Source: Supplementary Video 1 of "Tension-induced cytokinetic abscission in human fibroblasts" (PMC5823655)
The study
The authors collect mitotic cells by shake-off, hold them without adhesion, then let them attach to different surfaces and follow the end of cell division. Earlier work showed that cytokinesis in normal cells halts without adhesion to matrix.

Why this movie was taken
It follows BJ cells (hTERT-immortalized, non-transformed human fibroblasts) that spent three hours in suspension in a non-adhesive Pluronic-coated dish and were then placed on a fibronectin-coated tissue culture plate. Imaging is label-free phase contrast in a single panel, so no molecular marker is shown. The printed clock runs from 05:09 (min:s) to 9:54:52 (h:min:s), about 5 min per frame over 118 frames. Scale bar 20 µm.

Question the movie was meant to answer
What becomes of a mitotic cell after re-plating (division, a bi-nucleated cell, or death), and how do its shape and position change over time?

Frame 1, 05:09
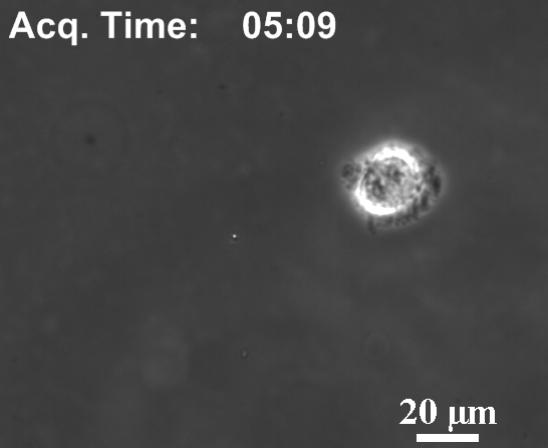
A human fibroblast taken in mitosis has just been returned to fibronectin after three hours without anchorage. Normally a mitotic fibroblast rounds up but keeps hold of the matrix through retraction fibres and some integrin contacts. After the chromosomes separate, RhoA activates an actomyosin ring that pinches the cell, and the daughters then respread and pull apart, which helps break the last intercellular bridge. In earlier work BJ cells formed and ingressed the furrow with or without anchorage, but in suspension the neck stayed near 5 µm wide and the cells did not divide (PMC5058720). The experiment therefore asks whether renewed integrin attachment lets the halves part, or whether they end up as one bi-nucleated cell or die.

At about five minutes the cell is still mostly a ball: its body, roughly 20 µm across, is thick enough to throw a bright phase halo. Around it, a lower, dark, granular fringe bulges out unevenly, widest on one flank, with a small knob opposite. These are probably blebs or the first lamellar protrusions testing the fibronectin; one still frame cannot separate the two. I see no clear furrow, distinct nuclei or chromosome plate. After three hours a furrow that has not yet formed is unlikely; two lobes pressed together or seen end-on would hide it, and regression of the furrow is the other possibility.

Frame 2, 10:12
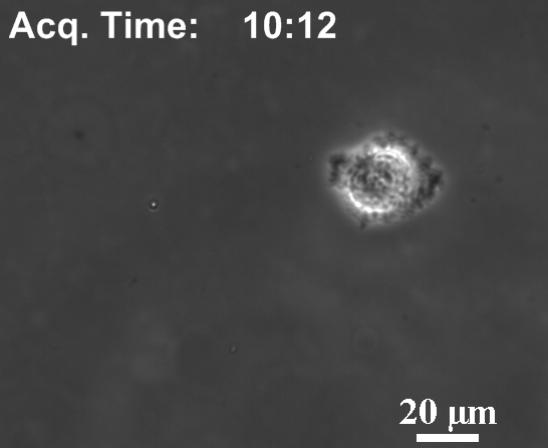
The fibroblast is attaching and beginning to spread on the fibronectin. The bright halo around its body has weakened, as expected when a rounded cell flattens. The low, granular fringe now surrounds more of the body, and the small knob has grown into a broader, blunt lobe. With the opposite flank drawn to a point, the cell's long span has risen from about 33 to 38 µm in five minutes.

Fringe that persists and widens favours adherent protrusion over blebs, which usually retract within a minute or two, though repeated blebbing between frames remains possible. In other fibroblasts, integrins binding fibronectin activate Rac and Arp2/3-driven actin assembly, and that is probably what pushes the edge out here. The two opposing lobes could be the start of polar spreading that would help daughters pull apart, or simply uneven early attachment. The central body remains a single rounded mass with no furrow, so division has not visibly resumed.

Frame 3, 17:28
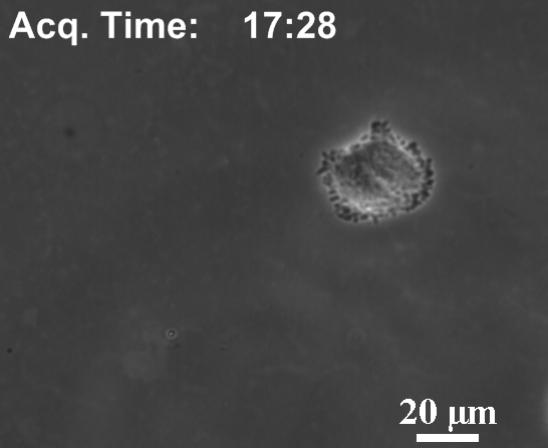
The fibroblast is flattening rather than reaching farther out. Its bright-rimmed ball has collapsed into a broad, greyer body, while its longest span stays near 37 µm. Thick cytoplasm is probably settling outward into the area already claimed as integrin contacts spread beneath the cell, although a focus shift may exaggerate the lost halo.

Attachment now looks all-round: the two opposing lobes have blended into a rounded-polygonal outline, with a new stubby protrusion on a third side. That weakens my suggestion of polar spreading to pull daughters apart. The edge is a narrow row of dark knobs, about 1–2 µm each, not a smooth lamellipodium, so I favoured lamellar protrusion too strongly. Small blebs, common in early spreading and at mitotic exit, fit at least as well.

A pale diagonal band now separates two darker areas within the body. It could be a shallow cleft between daughter halves or only a surface fold. The outline is not pinched at its ends, so cleavage is not established.

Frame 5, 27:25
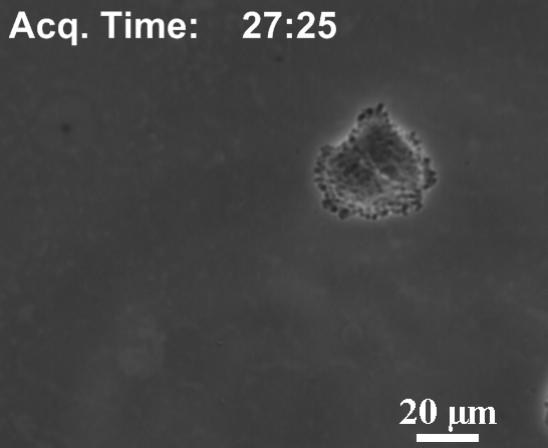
The fibroblast is gaining ground on the fibronectin mainly on one side. The stubby protrusion first pushed its knobbed tip about 5 µm farther out, and the darker, thinner cell body then filled in behind it, turning a narrow stalk into a broad-based lobe. Edge first, cytoplasm second suggests that new integrin contacts hold at the tip and that actin-driven spreading and cortical pressure carry the body forward, though neither is visible here. The knobs still ring the cell but have shifted position, which fits repeated blebbing on an active cortex better than a settled lamellipodium.

The pale diagonal band has persisted and narrowed into a crisper line between two darker masses, making a passing surface fold less likely. One end now runs toward a concave stretch of the outline beside the new lobe, as a cleft between daughter halves might. The opposite end has no matching deep notch and I cannot resolve nuclei, so a stalled or resuming furrow is plausible but unproven.

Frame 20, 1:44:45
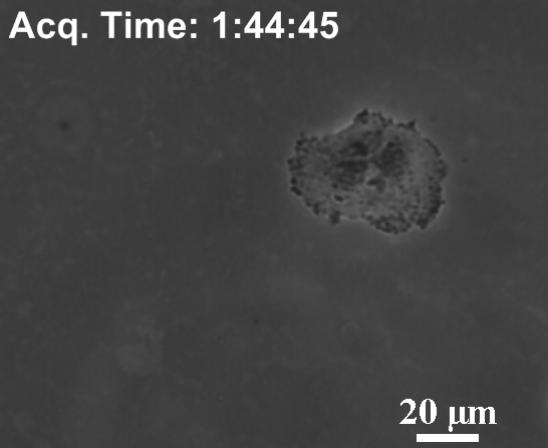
The fibroblast keeps spreading on fibronectin, but more slowly and in all directions, while the two thick halves inside it turn around each other. Over about 77 minutes its span grows from roughly 39 to 51 µm, and the early lobe is absorbed as the edge beside it fills in. Pale, thin cytoplasm now surrounds a thicker centre, as expected when integrin contacts resist cortical tension and actin keeps extending the margin. The knobs persist but form a thinner, patchier rim, so edge blebbing or ruffling is probably subsiding.

The crisp line fades after about 0:47. By 1:35 the pale gap between the dark masses runs in a clearly different direction, and at 1:44 it tilts the opposite way, because one mass has moved around the other. Its old alignment with the concavity beside the lobe was therefore temporary. The halves are probably sliding and pivoting, although a surface fold replaced by a new gap could look similar.

A dark, comma-shaped body in a pale patch beside the gap, clear from about 0:52 and followed since, is probably a nucleolus in a re-formed, interphase nucleus. Mitosis itself is then over, at least in this half. The dark masses are more likely granule-rich, thick cytoplasm than nuclei. A shallow notch lies roughly in line with the gap, but uneven spreading could also produce it, so a bi-nucleated cell and two joined daughters both remain possible.

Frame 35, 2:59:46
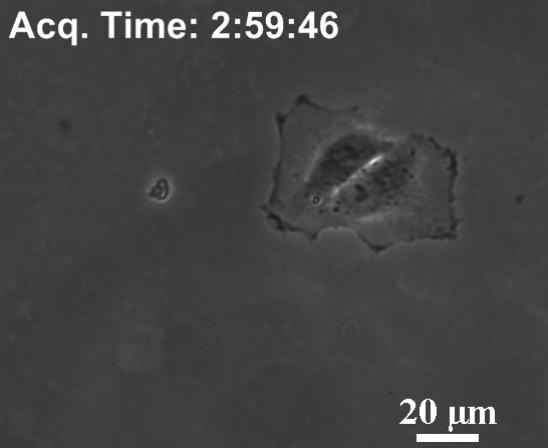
The fibroblast now looks like two daughters lying side by side, each spreading away from the other. The halves keep turning until about 2:05, leaving the gap nearly at right angles to the line seen at 0:27. That gap then sharpens into a bright line about 20 µm long between the two dark bodies, as expected of a cleft between two thick cells. The outer edge is stepped near both ends of that line. One notch filled in around 2:20, then reopened and deepened as a matching step formed opposite, so uneven spreading alone explains them less well.

The comma-shaped body stays in one half, and from about 2:45 a similar dark body appears in the other, roughly 14 µm away across the cleft. Each half therefore probably holds one interphase nucleus.

Each half extends a thin lamella outward, widening the pair from about 51 to over 60 µm. The knobs gave way first to a smoother rim, then to pointed corners joined by straight or concave edges, which suggests firmer adhesions pulled on by actomyosin.

Apparently continuous cytoplasm beyond the cleft could be abutting or overlapping lamellae. Cleavage probably happened before plating, with traction now exposing it. The halves still touch, so a remaining bridge, and even a bi-nucleated outcome, cannot be excluded.

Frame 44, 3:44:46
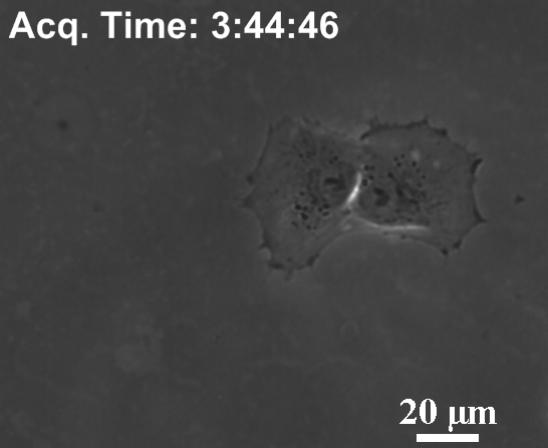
The two fibroblast halves are pulling apart, now along a shared axis that runs across the cleft. Their lamellae advance in opposite directions, stretching the pair from about 64 to 78 µm, while the waist narrows from roughly 35 to 28 µm. The bright cleft turns upright and shortens from 20 to about 12–14 µm, fastest after 3:20, so the daughters are pivoting as well as separating. Traction through integrin adhesions is the likely driver; the concave edges between pointed corners suggest actomyosin tension.

The nuclei are not yet parting much, from about 14 to 16 µm. They do become clearer, each a rounded, paler area around its dark nucleolus-like body, because the thick centres have flattened and the granules have dispersed. This strengthens the reading that both halves are in interphase.

The lower step I cited filled in before a broader concavity formed, so that step was weak evidence. Better support is the distinct ruffled margin of one half, ending against its neighbour beside the upper notch. Cytoplasm still spans the waist below the cleft, through overlap or a bridge, so abscission is unproven.

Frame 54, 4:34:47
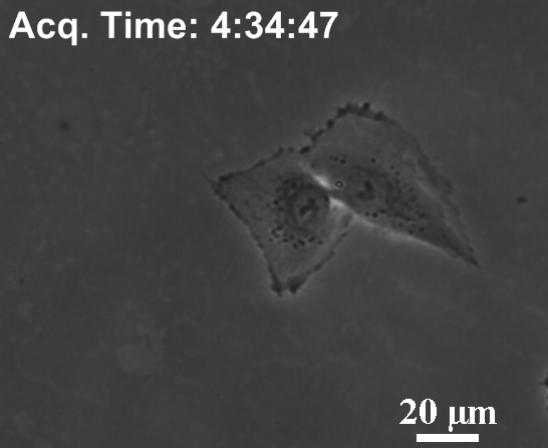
The two fibroblast halves now move as individuals, which strengthens the case for two daughters. One gathers its broad outer lamella into a tapered tail, mainly from about 4:10, while its opposite end advances as a knobbed, ruffling front past its neighbour's upper edge. The other stays four-cornered with straight sides. In migrating fibroblasts, Rac-driven actin assembly builds such fronts while RhoA–myosin contraction draws in the tail, so similar polarization is likely here.

Separation itself has stalled. Tip-to-tip span grows to about 90 µm, but the contact zone stays near 27 µm and the probable nuclei part only from about 16 to 20 µm. The shared pulling axis I described has not held: the daughters are pivoting and sliding along each other.

The cleft has tilted to align with the tailed cell's lower edge, and the other cell's margin can be followed almost to it. Much of the cytoplasm below the cleft is therefore probably that cell's lamella, not a bridge. A thin bridge could still persist, perhaps at the dark break in the cleft.

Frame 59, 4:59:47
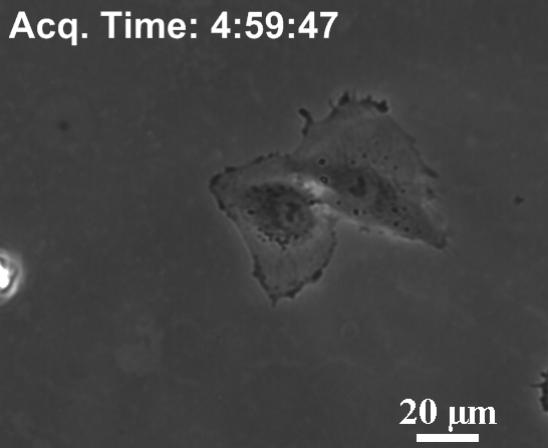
The tailed fibroblast is carrying its polarization through to actual movement. Its tail tip draws in about 12 µm, mostly before 4:50, while the ruffling front at its opposite end advances about 4 µm and broadens, raising a dark, finger-like projection beside its neighbour. In migrating fibroblasts, myosin contraction and release of rear adhesions allow this retraction while actin assembly renews the front; that probably applies here. The small spikes along the outer flank could be retraction fibres left as that lamella pulls in.

The neighbour has changed too, trading its straight lower side for a rounded, knobbed margin, so its lower lamella is probably protruding again rather than being held taut.

Shorter tip-to-tip span, now about 78 µm, reflects tail retraction, not the daughters rejoining. The probable nuclei have drifted from about 20 to 24 µm apart, yet the contact zone stays near 26 µm. A dark strand still crosses the bright cleft, so a remaining bridge or overlapping cytoplasm is possible, and abscission remains unproven.

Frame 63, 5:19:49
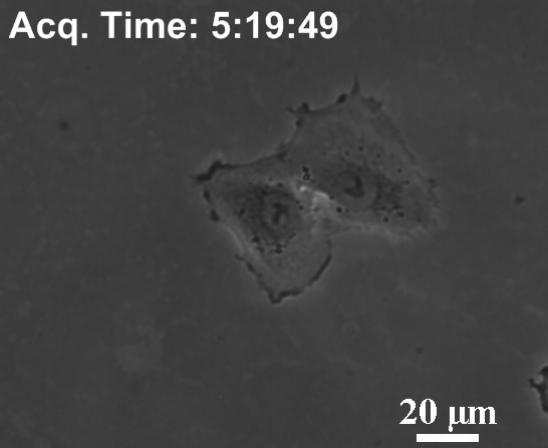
Both fibroblasts remain motile and in contact, but the sister's body begins to draw away. The tailed cell draws in and blunts its tail by roughly 8 µm, mainly after 5:09. Its broad ruffling front does not advance to match: from about 5:09 a thin spike extends from it, and the edge beside the spike becomes concave between pointed corners. Probably the tips are anchored by adhesions while actomyosin tension pulls on the margin between them. I overstated this cell's directional migration, since it is losing its tapered shape.

The neighbour becomes the more clearly protrusive cell, pushing a dark, ruffled corner about 5 µm away from its sister and shifting its outer flank the same way, probably through renewed actin assembly. Its nucleus follows by about 4–5 µm, mostly after 5:09, while the tailed cell's nucleus hardly moves.

The probable nuclei therefore part from about 23 to 28 µm, and each now shows a clearer pale outline around its dark body. The contact zone nevertheless widens to about 30 µm as the lower notch partly fills. The bright cleft shortens and blurs, and the dark strand is no longer distinct. Flattening or overlap could hide it, so this does not prove abscission.

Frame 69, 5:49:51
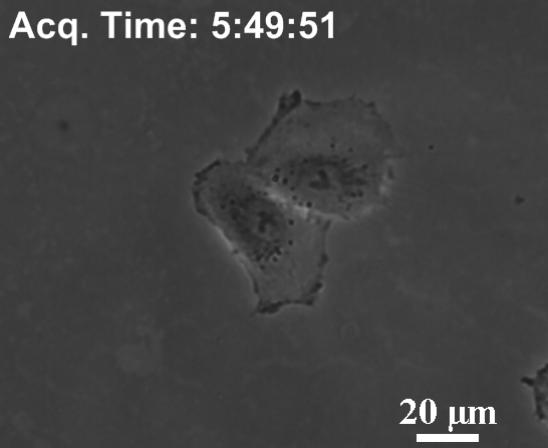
The upper fibroblast completes a step of migration by letting go at its rear. Its outer end sharpens again into a point that holds its place until 5:44, while the edge leading to it becomes straight and bright-rimmed, as expected of a tail stretched between firm adhesions. Its probable nucleus is already on the move, creeping about 7 µm toward the front during these 25 minutes. By the next frame the rear end has pulled in about 13 µm and rounded off, and the nucleus jumps a further 6 µm. Stored actomyosin tension recoiling when rear adhesions release is the likely cause of the jump. A dark ruffled edge thickens on the leading side before this release, from about 5:39, so I dismissed this cell's directional migration too soon.

The sister rounds off its dark corner and draws its lower lamella into two anchored points joined by a concave edge.

The movement carries this cell along and slightly toward its sister, not away: the probable nuclei close from about 28 to 23 µm, and contact stays about 30 µm long. The bright cleft is again a long, clean line and both margins can be followed to its lower end, favouring two abutting cells; a thin or hidden bridge remains possible.

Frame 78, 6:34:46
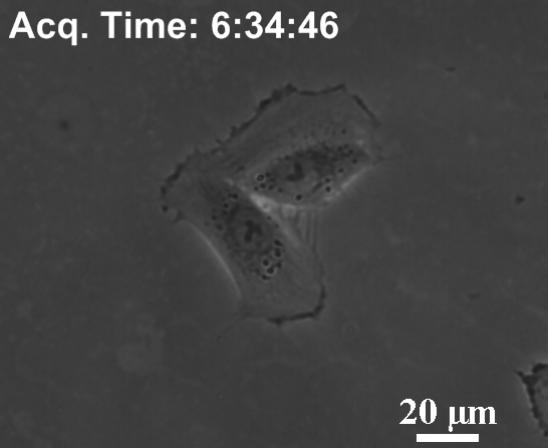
The two fibroblasts begin to peel apart from the lower end of their contact while staying hinged at the upper end. Between about 6:04 and 6:19 the upper cell's trailing side rises into a taut, bright-rimmed edge and its body swings away from its sister, opening a wedge. Fine parallel strands then span the wedge to the sister's lower lamella. Several strands fit retraction fibres or cell–cell adhesions under tension better than one intercellular bridge, though tension folds in a thin lamella are possible.

The sister elongates, advancing its upper lobe about 10 µm and its lower end 3–4 µm, while its outer flank becomes a smooth concave arc, probably an actomyosin cable held between adhesions. The upper cell's ruffling flank also spreads forward, so the upper notch disappears by 6:34, probably through lamellar overlap.

The probable nuclei, now clearer, part only slightly, to about 25 µm. Two daughters remain the best reading, but the overlapped hinge could still hide a bridge.

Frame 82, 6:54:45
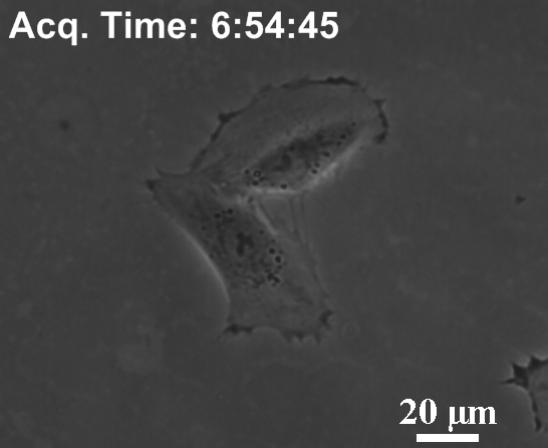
The two fibroblasts are now loosening the hinge that held them together at the upper end of their contact. From about 6:44 the notch there reopens, then deepens as the upper cell's ruffling flank draws back beside it. Such quick reopening supports my reading that overlapping lamellae had hidden it. The remaining contact is roughly 20 µm wide, and the probable nuclei part from about 24 to 29 µm, their clearest separation so far.

Each cell spreads away from the other. The upper cell's front advances a few micrometres and rounds into a broad arc, while the sister pushes its lower end out about 5 µm in spiky, scalloped corners and narrows its upper lobe to a point. Actin-driven protrusion and myosin tension between adhesions probably pull them apart together.

Strands still cross the wedge without snapping, so some attachments bear the load. Pale cytoplasm remains continuous-looking at the hinge, so a thin bridge is not excluded.

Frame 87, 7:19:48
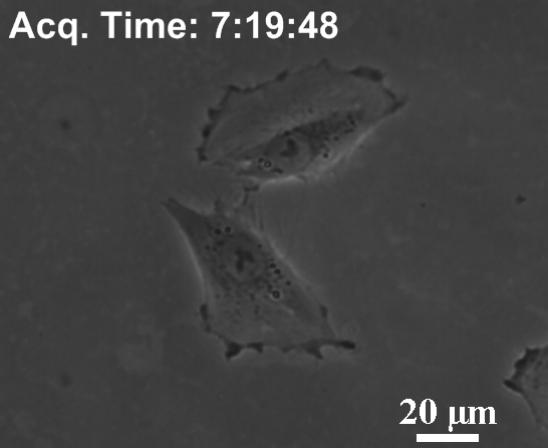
The two fibroblasts have finally let go along nearly all of their contact, which makes two daughters with one probable nucleus each the firm reading and a shared bi-nucleate cell unlikely. The hinge holds until about 7:04, then thins and parts quickly from 7:09 to 7:19, while the probable nuclei move from about 30 to 40 µm apart. The continuous-looking cytoplasm there could have been overlapping lamella, a stretched bridge, or both. In earlier work, BJ daughters replated after three hours in suspension stayed joined for 6–9 h by a septin-stabilized bridge without a midbody, until tension broke it ("cytofission", PMC6702736). The timing here fits that, but septins are not labelled.

Opposed protrusion is the likely driver: the upper cell's broad front advances about 6 µm, and the sister extends its lower edge and a spiky corner while its upper tip draws back about 8 µm. That looks like migration away, with myosin contraction probably retracting the rear.

The long strands over the wedge have faded or been drawn in. One thin, dark-topped strand, with finer ones beside it, still spans the roughly 8 µm gap near the old hinge. It could be a remnant of the cytokinetic bridge or merely a retraction fibre, so the final break is not yet shown.

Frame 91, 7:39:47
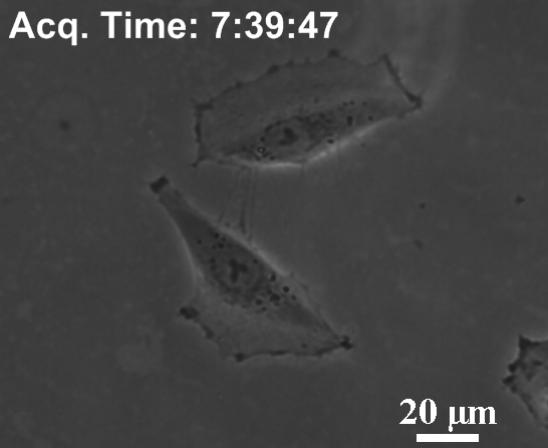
The two fibroblasts now act as separate migrating cells, tied only by fine threads. The gap near the old hinge widens from about 8 to 20 µm, fastest before 7:24, and the probable nuclei part from about 40 to 46 µm. The dark-topped strand breaks up or retracts by 7:24, leaving several nearly parallel threads that lengthen and then thin to two or three. That pattern fits retraction fibres better than one cytokinetic bridge, though a bridge could lie among them and abscission remains unconfirmed.

The upper cell polarizes away from its sister: its broad lamella advances about 3–5 µm while its bright-rimmed rear straightens and follows, probably under myosin tension. The sister takes on a spindle-shaped body with a thin lamella on the flank facing away. Its upper tip, which I read as a retracting rear, instead extends about 6 µm and ends in a dark, ruffled pad, so its polarity is not settled.

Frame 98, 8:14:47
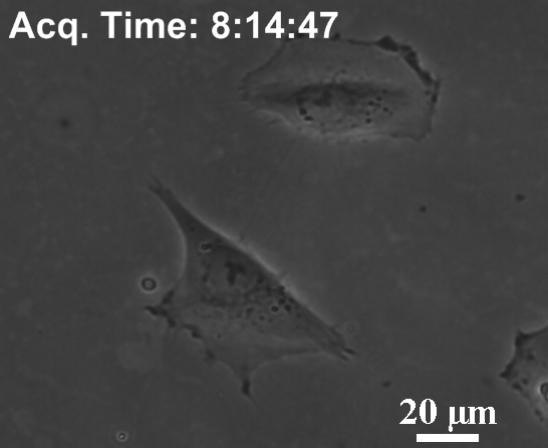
The upper fibroblast crawls away from its sister, whose body stays put, so nearly all the new separation is this cell's doing. It also turns: from 7:44 its tapered far end forks into dark ruffles that broaden by 8:04 into a thick new front. The opposite end loses its ruffled edge, streaks into fine fibres, then draws in about 15 µm, quickest from 8:04 to 8:09. Its probable nucleus travels about 16 µm. Actin assembly probably moved to the new front while myosin contraction hauled in the rear.

The sister extends two corners on its far flank by 10–12 µm each, the lower one mainly after 8:00, with a concave edge probably under tension between anchored tips. Its upper pad first advances about 8 µm by 7:49, then frays and gives back much of that by 8:14, so that tip was probably not a lasting front.

The probable nuclei part from 46 to about 63 µm and the gap reaches roughly 40 µm. The threads stretch as the gap opens: a fine pair still spans it at 8:09, and by 8:14 only part of one can be followed out from the upper cell. Threads this long that thin without pulling the cells back fit retraction fibres, and the daughters are now probably separate, although phase contrast could miss a very thin link.

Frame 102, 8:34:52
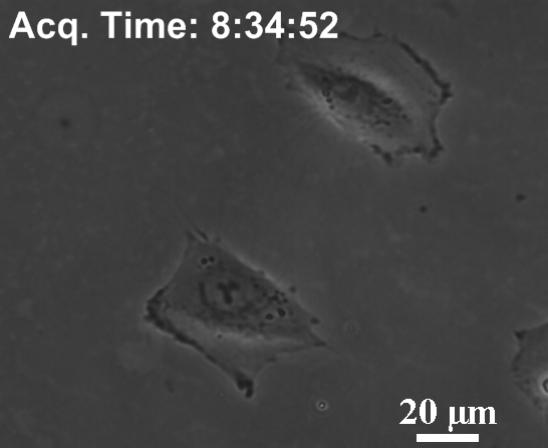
Both daughter fibroblasts now polarize away from each other, so separation is no longer mainly the upper cell's work. The sister fills the concave edge between its two far corners with a continuous dark ruffled front by about 8:29, probably because actin assembly overcame the tension there. Its former upper tip draws in steadily by about 20 µm and its lower tip by about 9 µm, leaving short spikes, while its probable nucleus shifts about 6 µm toward the new front. That supports my reading of the upper pad as a failed front, and myosin contraction probably pulls in these ends.

The upper cell pivots. Its tapered rear splits into fine tips and retracts about 15 µm, while ruffles spread from its existing front around the lower corner from about 8:24, reorienting the body.

The probable nuclei part from about 63 to 75 µm, with one visible per cell. No thread crosses the roughly 50 µm gap, strengthening the case for completed division.

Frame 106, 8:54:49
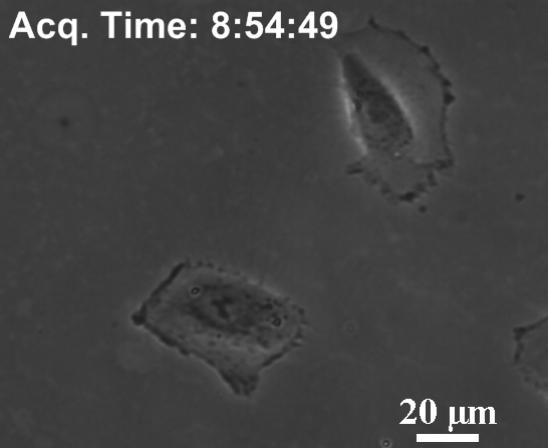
The upper fibroblast turns by extending a new front and then releasing its rear, so its travel is now sideways to its sister rather than away. Its ruffled lower lamella advances about 12 µm, already extending by 8:39, while the tapered rear holds and its flank becomes straight and bright-rimmed, as under tension. The rear lets go after 8:44, drawing in roughly 10 µm within five minutes and then further, and the body swings upright. Stored myosin tension, released as rear adhesions fail, probably repeats the earlier recoil. My statement that both daughters polarize away from each other therefore no longer fits this cell.

The sister keeps shifting away. Its two trailing tips retract 8–10 µm into a rounded edge fringed with fine spikes, probably retraction fibres, while both concave edges beside its front fill with ruffles and its nucleus moves 5–6 µm.

The nuclei part only slightly, to about 79 µm, and no thread is visible between these two apparently uninucleate daughters.

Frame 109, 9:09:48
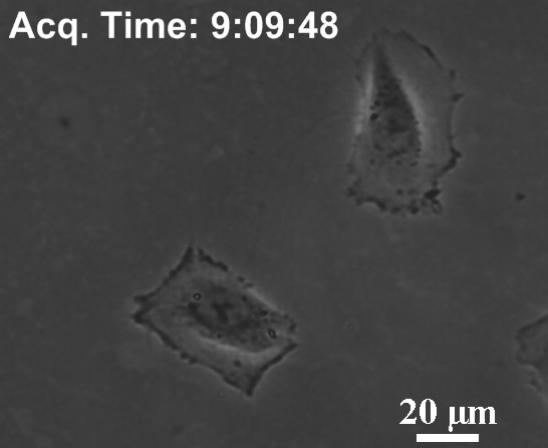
The upper fibroblast consolidates its new direction by broadening its front and bringing its body in behind it. Its lower lamella advances only about 4 µm, but the pointed tip becomes a wide, ruffled edge as the corner nearest its sister fills in. Dark granules spread into this formerly clear lamella, probably as cytoplasm and organelles follow the actin-driven edge. The body pivots upright and its probable nucleus shifts about 5–6 µm. Its far flank meanwhile turns spiky and scalloped, probably because protrusion there has given way to tension between adhesions.

The sister has paused, so my "keeps shifting away" no longer holds. Its nucleus barely moves and its ruffled front turns concave between pointed corners. One upper corner extends about 5–6 µm, and ruffles return on the neighbouring edge that had been retracting, so its polarity is again unsettled.

The nuclei remain about 80 µm apart and no thread is visible. Both daughters remain spread and active, with no sign of death or fusion.

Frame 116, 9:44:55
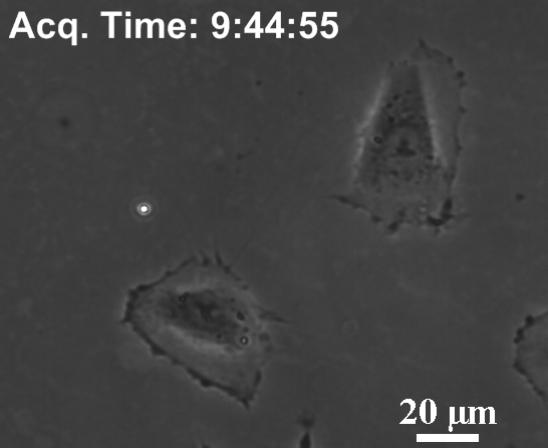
Both fibroblasts are shifting body and nucleus toward fronts they had already built. In the upper cell, the lower edge gains about 6 µm and the corner nearest its sister extends a pointed spike by about 7 µm. The granular body widens into a triangle behind it, and the nucleus, now clear as a pale outline around a dark nucleolus-like body, follows by about 7 µm. The body's trailing apex holds until about 9:34, then draws in and blunts, probably as rear adhesions weaken under myosin tension.

The sister's polarity, which I called unsettled, now favours the side away from its neighbour. Its revived upper corner rounds off into fine spikes by 9:44, and between 9:39 and 9:44 its right-hand rear corner draws in, leaving a thin spike, probably a retraction fibre. Meanwhile its far edge fills outward and the nucleus moves about 5 µm that way.

Because the upper cell moves partly toward its retreating sister, the nuclei stay near 82 µm apart. Each cell still appears uninucleate and no thread is visible, consistent with completed division.

